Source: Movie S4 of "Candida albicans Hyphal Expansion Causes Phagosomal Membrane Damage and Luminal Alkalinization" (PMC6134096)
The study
The authors let mouse RAW 264.7 macrophages engulf the fungus C. albicans, which can grow as yeast or as hyphae, and use live ratio imaging to study what controls the pH inside the phagosome.

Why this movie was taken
To follow the pH of individual phagosomes at short intervals, about 3 h after phagocytosis. Left pair, labelled "wild-type": wild-type C. albicans; right pair, labelled "ECE1 null": the ece1Δ mutant, which lacks the precursor of the pore-forming peptide candidalysin. In each pair the pseudocolour image is on the left and the transmitted-light (DIC) image on the right. The yeast were coated with FITC-concanavalin A before uptake; the pseudocolour presumably shows the 490/440 nm FITC excitation ratio, with blue for lower (more acidic) and warmer colours for higher (more alkaline) values. The right pair is black in the last frame. No clock or scale bar is visible; the paper gives intervals of 5 s or 2 s for such recordings, and which applies here is unsure.

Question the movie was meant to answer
How does the pH signal of single phagosomes behave over time, and does it differ between wild-type and ece1Δ fungus?

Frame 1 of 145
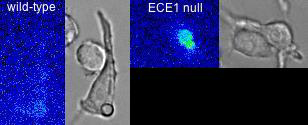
Each pair shows RAW 264.7 macrophages holding *C. albicans* in a phagosome about 3 h after uptake. Normally the macrophage's V-ATPase pumps protons into this compartment while lysosomes fuse with it, and the membrane must stay tight to hold the acid. A growing hypha strains that membrane, and candidalysin, cut from Ece1, could perforate it and let protons leak out. The movie asks whether pH holds steady or jumps in single phagosomes, and whether such behaviour needs Ece1. FITC-concanavalin A was bound before uptake, so it should report mainly from the original yeast wall, not from hypha grown later; its ratio rises with pH.

In the wild-type pair, a macrophage is drawn out into a long taper, probably along an internal hypha. Its weak, low signal coincides with the round, refractile body at its broad end, likely the mother yeast, consistent with an acidic phagosome. The *ece1*Δ signal sits over a rounded body in a lobed macrophage and reads higher, highest at one end, suggesting a less acidic phagosome at this moment. These are single uncalibrated phagosomes, and the wild-type signal barely exceeds noise, so the difference cannot yet be credited to candidalysin.

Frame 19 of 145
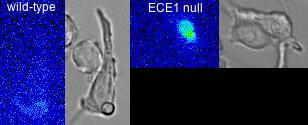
Neither phagosome makes a lasting pH shift over these 18 frames, about 36 or 90 s depending on which interval applies. The wild-type phagosome stays low, so if it is intact, proton pumping is probably keeping pace with any leak. Its faint signal is no stronger or wider than at the start, but it covers the broad base of the macrophage as well as the refractile body. It may include coat outside the mother yeast or out-of-focus light, so the assignment to that yeast alone is less secure.

The *ece1*Δ phagosome keeps its intermediate ratio, with at most a slight upward drift. Its more alkaline end dims for a few frames early on, flickers, and is clear again by the end. A brief imbalance between pumping and leak could do this, but the whole field shifts twice in the first eight frames, macrophage and signal together, so the early dip at least may come from repositioning or refocusing. The persistent difference between the two ends could reflect incomplete enclosure or two unequally acidified fungal bodies, which these frames cannot distinguish.

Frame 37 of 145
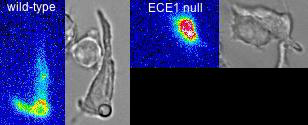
Both phagosomes lose their low-pH state abruptly, the *ece1*Δ one first. Its FITC signal jumps between frames 28 and 30, climbs to about 33, then holds at the top of the display range. The wild-type phagosome stays low through 34 and has jumped at 35, within one interval of 2 or 5 s, with no matching jump in background, macrophage shape or focus. Merely slowing the V-ATPase, or slow build-up of fungal ammonia, would probably alkalinise more gradually, so a sudden breach is likelier, with protons escaping into neutral cytosol or medium. Mechanical tearing by the hypha could do this. In this *ece1*Δ cell, candidalysin was not required, though it could still contribute in wild type.

The wild-type signal appears first at the mother yeast and along the base, then climbs the taper over the next two frames. The leak therefore probably opened near the yeast end, and the pH change spread along a narrow space around the hypha, although dye moving up the taper would look similar. Because FITC also brightens with pH, an intensity contribution would exaggerate the apparent extent.

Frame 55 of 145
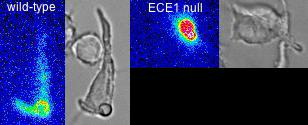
The wild-type phagosome regains its low pH and then loses it again, so its leak is reversible. Its FITC signal falls partway by frame 40 and is low by 43, though still slightly above its starting level. It then creeps up through 50, jumps at 51 to about its earlier height, and is already starting to fall at 55. Recovery within about 12–30 s suggests the breach resealed and the V-ATPase pumped the lumen acidic again, perhaps helped by lysosome fusion or membrane repair, neither of which is visible here. The slow creep could be a small residual leak that then widens under continued strain from the hypha. The signal returns in the same base and taper, so most label stayed put, which makes escaped dye less likely. The macrophage's outline barely changes, arguing against gross rupture.

The *ece1*Δ phagosome stays high throughout while its macrophage reshapes, consistent with a leak that pumping and repair have not yet overcome. Its signal sits at the top of the display range, so smaller swings there would be hidden. One phagosome per strain cannot tie this difference to Ece1.

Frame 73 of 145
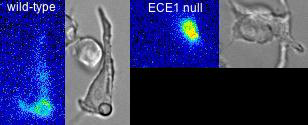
The *ece1*Δ phagosome now also re-acidifies, but only in part. Its FITC signal is still high at frame 59, falls over about four frames (8 or 20 s) and levels off by 63 at a plateau clearly above its level before the jump, where it stays through 73. Its long episode is therefore not permanent. Probably the breach largely closed and the V-ATPase pumped protons back, leaving either a residual leak or a phagosome that has not regained its former acidity. Since phagosomes usually take minutes to acidify, fusion with already acidic lysosomes may have helped, supplying both membrane and acid.

The wild-type phagosome cycles again. It is low at 58, but from about 61 it holds a small, steady elevation at the mother yeast and base, then jumps a third time at 68 and is well down again at 73. That step suggests a minor leak balanced by pumping before the larger breach. The yeast and base brighten first and the upper taper about a frame later, while all fall together, suggesting one connected lumen in which the change starts near the yeast. Repeated leak and resealing under hyphal strain fits this best, with no rupture visible. The mutant's reversible episode shows that candidalysin is not essential for such swings.

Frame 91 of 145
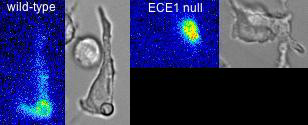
Both phagosomes leak and recover again, and the *ece1*Δ one now does so briefly. Its FITC signal holds its plateau through frame 79, climbs over about four frames to a peak at 83, and falls back as gradually by 87 or 88. This pulse of about 16–40 s, far shorter than the mutant's first episode, shows that duration varies within one phagosome and need not reflect genotype. Its even rise and fall suggests a smaller leak that slowly outpaces pumping and is then overtaken, rather than one large tear. The macrophage keeps remodelling around the fungus, but that continues without matching the pulse.

The wild-type phagosome is nearly re-acidified at 76, then settles slightly higher from 79 through 86, before a fourth jump at 87 that has largely subsided at 91. The intermediate plateau resembles the one before the third jump and suggests a partly sealed membrane, with V-ATPase pumping balancing a residual leak. The background also changes level at 78, so this second plateau is less certain. Yeast, base and taper again fall together while the macrophage's outline stays intact, supporting transient breaches of a shared lumen. Candidalysin might still alter their frequency, which one phagosome per strain cannot test.

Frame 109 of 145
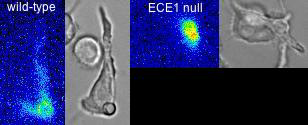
Both phagosomes lose and regain their acid again, so the macrophage's pumping and repair are not yet exhausted. The wild-type phagosome completes its fourth recovery by frame 94 and stays low through 102. Its FITC signal then edges up at 103, jumps a fifth time at 104, stays high through 107 and is partly down at 109. The small rise one frame before the jump, at the yeast and base, could be the breach opening within that interval. Signal from the yeast, base and taper returns after each recovery, which suggests the labelled material stays in a connected lumen while protons escape.

The *ece1*Δ phagosome makes another brief pulse, weaker than the last: up at 97 within one frame, held to 99 and back by 102, about 10–25 s in all. Its macrophage changes little during the pulse. At 109 the signal looks elongated without a comparable ratio jump, so a change of tilt or focus alone probably does not cause these pulses. Recurrence in the mutant strengthens the case that such swings can occur without candidalysin.

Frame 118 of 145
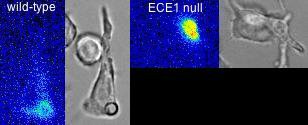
The wild-type phagosome appears to leak again after an unusually short recovery. It nearly re-acidifies by frame 111, keeps a little signal at the mother yeast through 113, then reads high at 114 and is well down again by 118. Earlier jumps came 16–19 frames apart, but this one follows the last by about 10, perhaps because the previous breach resealed incompletely or hyphal strain reopened a weak spot.

This sixth onset is the least secure. In the very same step the macrophage, its taper and the neighbouring cell all change appearance at once, so the recording was refocused there or skips some time. Time missing at that step would make the spacing longer than it looks, and the new focus may lower the peak, which is only about two-thirds of the earlier ones. The altered view persists while the signal falls, so the decline itself fits renewed V-ATPase acidification rather than focus.

The *ece1*Δ phagosome makes no pulse. Its signal regains a compact outline and holds its plateau, so its pH shows no measurable change.

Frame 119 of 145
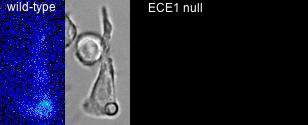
The wild-type phagosome is still in the low-pH recovery after its sixth leak, with the FITC signal weak over the mother yeast and base and a faint haze along the taper. It is about half as strong as one frame earlier, which fits continued V-ATPase pumping, but the whole field also dims slightly in this frame, so part of that drop may not be pH. The macrophage's outline is essentially unchanged.

The *ece1*Δ recording ends here: fluorescence and DIC go black together, so this is not quenching, acidification or cell death. The mutant phagosome was last seen on a plateau well above its starting level, and its later fate is unknown.

Over the shared 118 frames, the wild-type phagosome jumped six times, the sixth during a break in the view, whereas the mutant had one long episode and two brief pulses. Both therefore leak and recover, which argues that candidalysin is not required. Frequency cannot be compared by strain from one phagosome each, especially if their frame intervals differ.

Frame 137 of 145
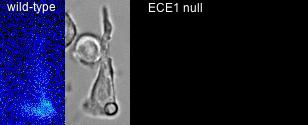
The wild-type phagosome leaks a seventh time, and this leak both opens more slowly and lasts longer than its earlier ones. Its FITC signal starts up again at frame 120, about six frames after the previous jump, and climbs over some seven frames (14 or 35 s) to a plateau, instead of rising within one or two. It stays raised through 132, apart from one dim frame at 130 in which the background dims too, whereas earlier episodes were already falling within about three to six frames. A breach that had sealed poorly and slowly reopened would fit, with proton escape outpacing the V-ATPase until repair, or the hypha's shifting load, closed it. The signal is partly down at 134 and low by 136, so pumping can still restore acid after the longer loss.

Yeast, base and taper again rise and fall together. The macrophage's outline and focus hardly change at onset, making refocusing an unlikely cause here. Two close leaks, the second prolonged, hint that repair is becoming less secure, but that is a guess from one phagosome.

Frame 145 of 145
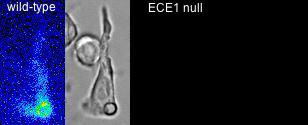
The wild-type phagosome leaks an eighth time, and the recording ends with this leak still open. Low through frame 139, its FITC signal has jumped at 140, within one interval of 2 or 5 s, rises a little further to 143 and stays high through 145, so proton loss outpaces the V-ATPase at the end and recovery is not seen. Just before the jump, the weak signal forms a rough ring at the mother yeast, as expected of coated wall. Base and taper then rise too, the upper taper slightly behind, which again suggests a shared lumen opening near the yeast. The macrophage barely changes shape or focus.

This onset comes about 20 frames after the last, close to the 16–19 frames between the first five jumps, which weakens my guess that repair was becoming less secure. Strain from the hypha may build until the membrane yields, then ease as it reseals. Hyphal growth and membrane breaks are not seen directly. Both strains show reversible pH swings, so candidalysin is not required; whether it changes their frequency remains open.

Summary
The macrophage's V-ATPase acidifies the phagosome around *C. albicans*, and this works only while the membrane holds protons. About 3 h after uptake, both phagosomes lose and regain low pH over 145 frames (about 5 or 12 min, at 2 or 5 s). The wild-type phagosome starts near background, then jumps at frames 35, 51, 68, 87, 104, 114 and 140, with a slower, longer rise from 120. The first five jumps rise within one or two frames and are reversed within about 7–9 frames (14–45 s); the last is still open at 145. The sixth coincides with a break in the view, so its onset is insecure and peak heights before and after it cannot be compared. The *ece1*Δ phagosome is high from about 30 to 59, recovers only to a plateau well above its starting level, then pulses near 83 and 97 before its record ends after 118. Repeated breach, resealing and renewed pumping, probably under hyphal strain, fits best; breach and repair themselves are not visible. Fungal ammonia is a poorer explanation: other work finds that it leaves the phagosome more slowly than the pump brings protons in (PMC6199499).

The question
The movie clearly shows that phagosomal pH signal can swing abruptly and reversibly rather than drift, if the signal is mainly pH. The wild-type phagosome is low at frame 34, high at 37 and low again at 43. The *ece1*Δ phagosome also jumps (28–33) and largely recovers (59–63), so such swings do not require candidalysin. The strain comparison is answered only partly. Over 118 shared frames, wild type made six jumps and the mutant three, but one phagosome each, unmatched hyphae and possibly different intervals prevent attributing this to Ece1. Without pH calibration, the depth of each swing is unknown; the mutant's long episode reaches the top of the display, and brightness may contribute to the signal. In the study's companion movie of yeast-locked fungus, a phagosome treated with GPN, named there as causing expansion, also rises, falls and rises again abruptly, while the untreated one stays low. Expansion may therefore be enough, without a hypha.

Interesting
1. The first five wild-type jumps come 16–19 frames apart, and the last follows the seventh by about 20. The sixth and seventh are closer, but time may be missing at the sixth. Small plateaus or a slow creep precede the second, third and fourth jumps. Strain might build until the membrane yields, then ease on resealing. Low confidence: eight events. Test by recording many phagosomes while tracking hyphal length, with yeast-locked or growth-arrested fungus as controls.

2. In the first jump the mother yeast and base brighten one to two frames before the upper taper; the lag is smaller in later jumps, and yeast and taper mostly dim nearly together. This suggests one connected, narrow lumen that loses protons near the yeast end but keeps larger material. Moderate confidence for the shared lumen, low for the site and for a small breach, since wall-bound label would stay anyway. Test with faster imaging, lumenal dextrans of different sizes and cytosolic galectin-3.

3. Re-acidification takes only seconds to tens of seconds, though new phagosomes usually take minutes. Lysosome fusion may supply both acid and membrane; in other work, calcium released from the stretched *Candida* phagosome recruits lysosomes that preserve its integrity (PMC7713255). Low to moderate confidence. Test by imaging labelled lysosomes at each recovery, and by blocking the V-ATPase with concanamycin or chelating cytosolic calcium.

